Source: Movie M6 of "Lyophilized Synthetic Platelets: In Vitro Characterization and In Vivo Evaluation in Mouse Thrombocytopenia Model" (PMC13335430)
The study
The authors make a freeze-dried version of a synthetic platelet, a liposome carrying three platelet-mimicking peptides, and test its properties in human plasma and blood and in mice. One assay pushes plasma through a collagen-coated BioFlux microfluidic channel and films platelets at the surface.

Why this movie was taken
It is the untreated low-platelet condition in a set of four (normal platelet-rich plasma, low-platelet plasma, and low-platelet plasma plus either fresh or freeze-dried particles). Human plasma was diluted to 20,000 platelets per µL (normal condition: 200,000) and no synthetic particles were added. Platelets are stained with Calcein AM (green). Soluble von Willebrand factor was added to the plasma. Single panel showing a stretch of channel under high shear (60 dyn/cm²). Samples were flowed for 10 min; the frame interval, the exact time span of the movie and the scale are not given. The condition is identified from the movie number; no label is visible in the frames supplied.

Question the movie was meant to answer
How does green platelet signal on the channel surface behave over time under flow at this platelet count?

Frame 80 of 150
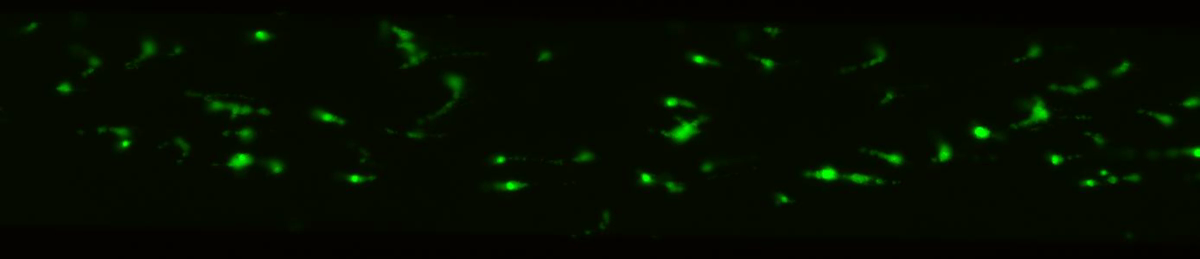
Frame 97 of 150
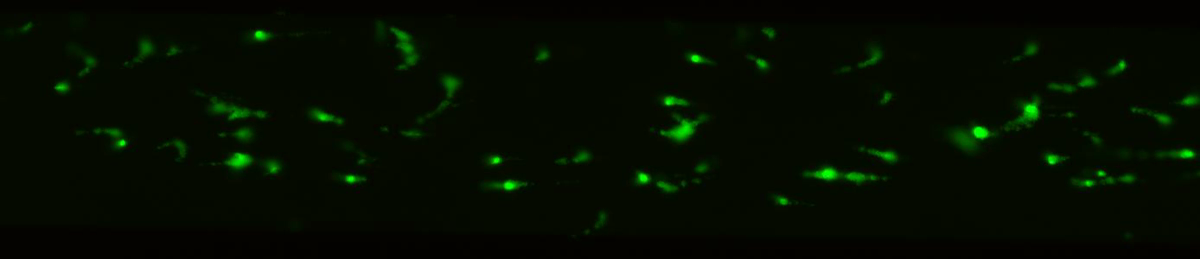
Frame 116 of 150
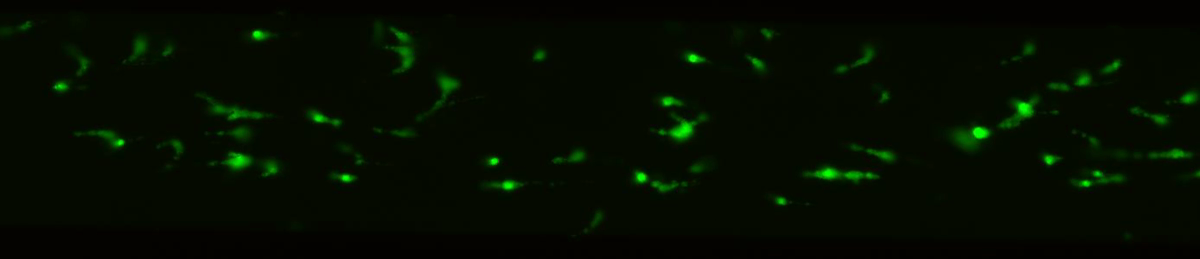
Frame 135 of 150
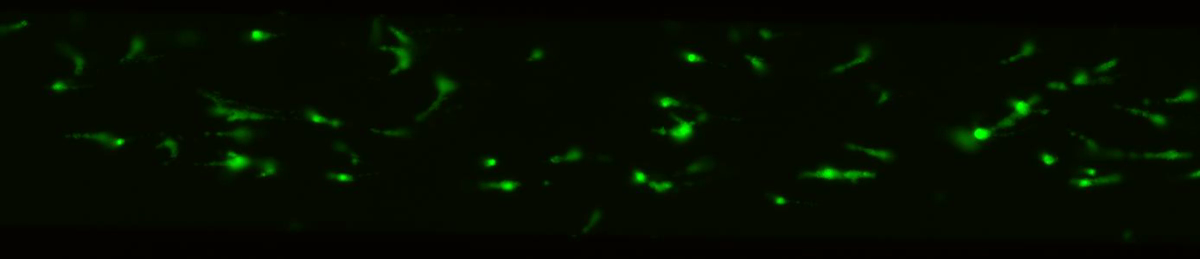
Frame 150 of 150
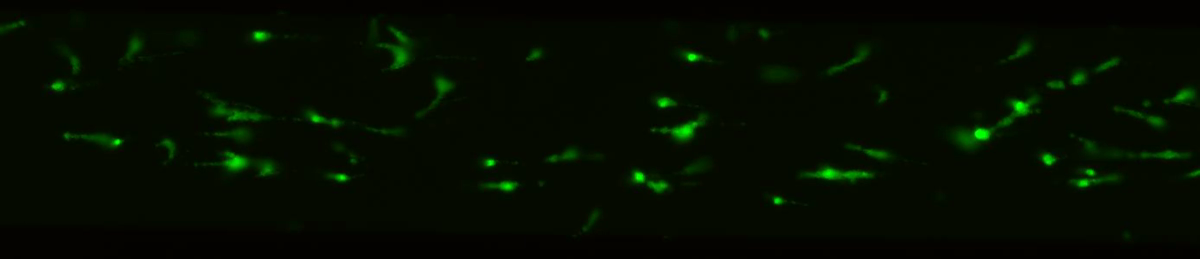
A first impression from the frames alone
Whole clusters snap off and are caught again about one cluster length away, then hang out of focus without moving on. Seen: each cluster vanishes from its site in one frame step, and a broad soft mass appears a short way along on the thread side and then stays. The three jumps look similar in length on the contact sheets. The notes measured about 80 to 97% of the lost signal in the new masses. The first mass stays put for more than 60 frames. Inference: the surface bond failed but a short link held, so the cluster swung into the lumen on a leash. A similar leash length at three sites could reflect the extension limit of VWF, a membrane tether or a collagen fibril. This is a failure mode between stable adhesion and embolization, and a surface-coverage measure would count it as growth because the defocused mass covers more area.

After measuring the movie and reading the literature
Platelet clumps break loose but stop nearby
In one movie of platelets under fast flow, three of three whole clumps that left their spot in a single frame reappeared, blurred, one to two clump widths downstream and stayed there; what stopped them was not seen.

What stopped the clusters could not be tested: the movie has one focal plane, unlabelled collagen and VWF, and no stated frame interval. What happened to them can be described.

Platelet clusters on collagen under strong flow are usually described as stuck or swept away. At frames 86, 131 and 142 of this low-platelet movie, a sharp cluster disappears in one frame and a broad soft patch appears downstream in the same frame. The jumps are 21-29 px, about one and a half to two cluster widths. The patches carry about 100%, 85% and 80% of the lost green signal. One blurred, shifted copy of the lost cluster accounts for about 70% of the change; the rest is unexplained. Neighbours neither move nor blur at those steps. A detector of lasting one-frame changes found three whole-cluster losses; three of three had a matching gain in the same frame, and none matched at six other lags. The observation is confirmed.

Flow runs to the right, and all three jumps go downstream, 23-30 degrees off axis. The best reading is that the in-focus bond failed and a hidden link, perhaps a loose collagen fibril or VWF bundle, held the cluster off the focal plane. Lift is inferred from blur. Release followed by capture nearby remains possible, especially for the first event: its patch lies against a bright cluster that was just as still over the next 64 frames. The first patch stayed put for 59 frames, the second crept about 1.5 px, and the third has only seven frames. Jump directions do not follow cluster tilt well, so that support for a fibre is withdrawn.

Two parts of the first reading fail. Three values cannot show a common leash length. Whether coverage rises depends on threshold: local area grows 25-57% at a low grey level, but two patches vanish at Otsu, and field coverage changes by about 0.1 point or less.

The sharp-to-soft form was found in none of five other movies, three of which were not testable. The normal-count movie has one large relocation, coming into focus instead, and four of its six losses were matched; two were not. The paper's text and Fig 4 show accumulation only. The nearest opened paper measures detachment on collagen as bulk loss; tethers and VWF anchorage are established. What remains new is three resolved cases of clusters that leave and stop. Fast z-stacks with labelled collagen and VWF would decide it.

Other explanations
1. Full release and capture a short way downstream by a neighbour or fibre: about 28%. For: A's mass lies against the bright cluster at (980,132), which is itself still, and the passage between frames is unseen. Against: 3 of 3 stop within 30 px, with no unmatched loss in this movie; no neighbour is obvious at B or C. Not excluded.
2. Unrelated aggregate lands as another leaves: about 3%. Against: same frame, similar signal, 0 matches at six lags.
3. Stage, focus, splice or codec artefact: under 2%. Neighbours stay sharp and unmoved. Codec blocks shape the edges of the soft masses only.
4. Cluster pivots about its own downstream end (a sub-case of being held): about 15%. Against: 81-94% of peak signal is lost at the old site, and tilt and jump directions agree poorly.
5. VWF extension limit sets a common leash length: under 10%; three values cannot test it.

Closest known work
Nearest opened: PMC3502277 (passages), real-time thrombus growth and 'dethrombosis' on collagen at 1500/s with embolization. Same: aggregates detach under shear. Differs: bulk fluorescence and loss, not a displaced cluster that stops nearby.
PMC6763557 (opened, passages): membrane tethers, stop-and-go motion and large rolling aggregates on VWF. Same: tethered hold under shear. Differs: no abrupt arrested cluster jump in the passages read.
PMC6863762 (opened, passages): VWF strands and nets anchor aggregates at high shear. Same: candidate holder. Differs: no such event described in the passages read.
PMC12960359 (opened, passages): force-dependent detachment and rupture of large clots. Differs: no retention.
PMC12687593 (not opened, abstract): simulated free VWF-platelet aggregates lift off. Differs: unattached.
PMC3880267 (not opened, abstract): thrombus detachment across shear rates.
Left as new: three resolved cases of a whole cluster leaving focus and stopping within two cluster widths. Searches covered titles and abstracts of open papers only.

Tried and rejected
Rejected: stage jump or splice; chance coincidence (lagged nulls); repeats in M7-M9 (nulls as high as matches); a fourth candidate at frame 144, one arm of a cluster folding in; coverage always counts it as growth; a shared leash length (n=3); A being unusually still (two of six nearby sharp clusters were as still); jump along the cluster's own tilt as evidence for a fibre.
Limits: the first soft-object tracking script stopped part-way and was replaced by fewer, approximate tracks. Scale and frame interval are not given, so no micrometres, forces or speeds are claimed. The call budget was spent when this check was requested, so no new test was run.

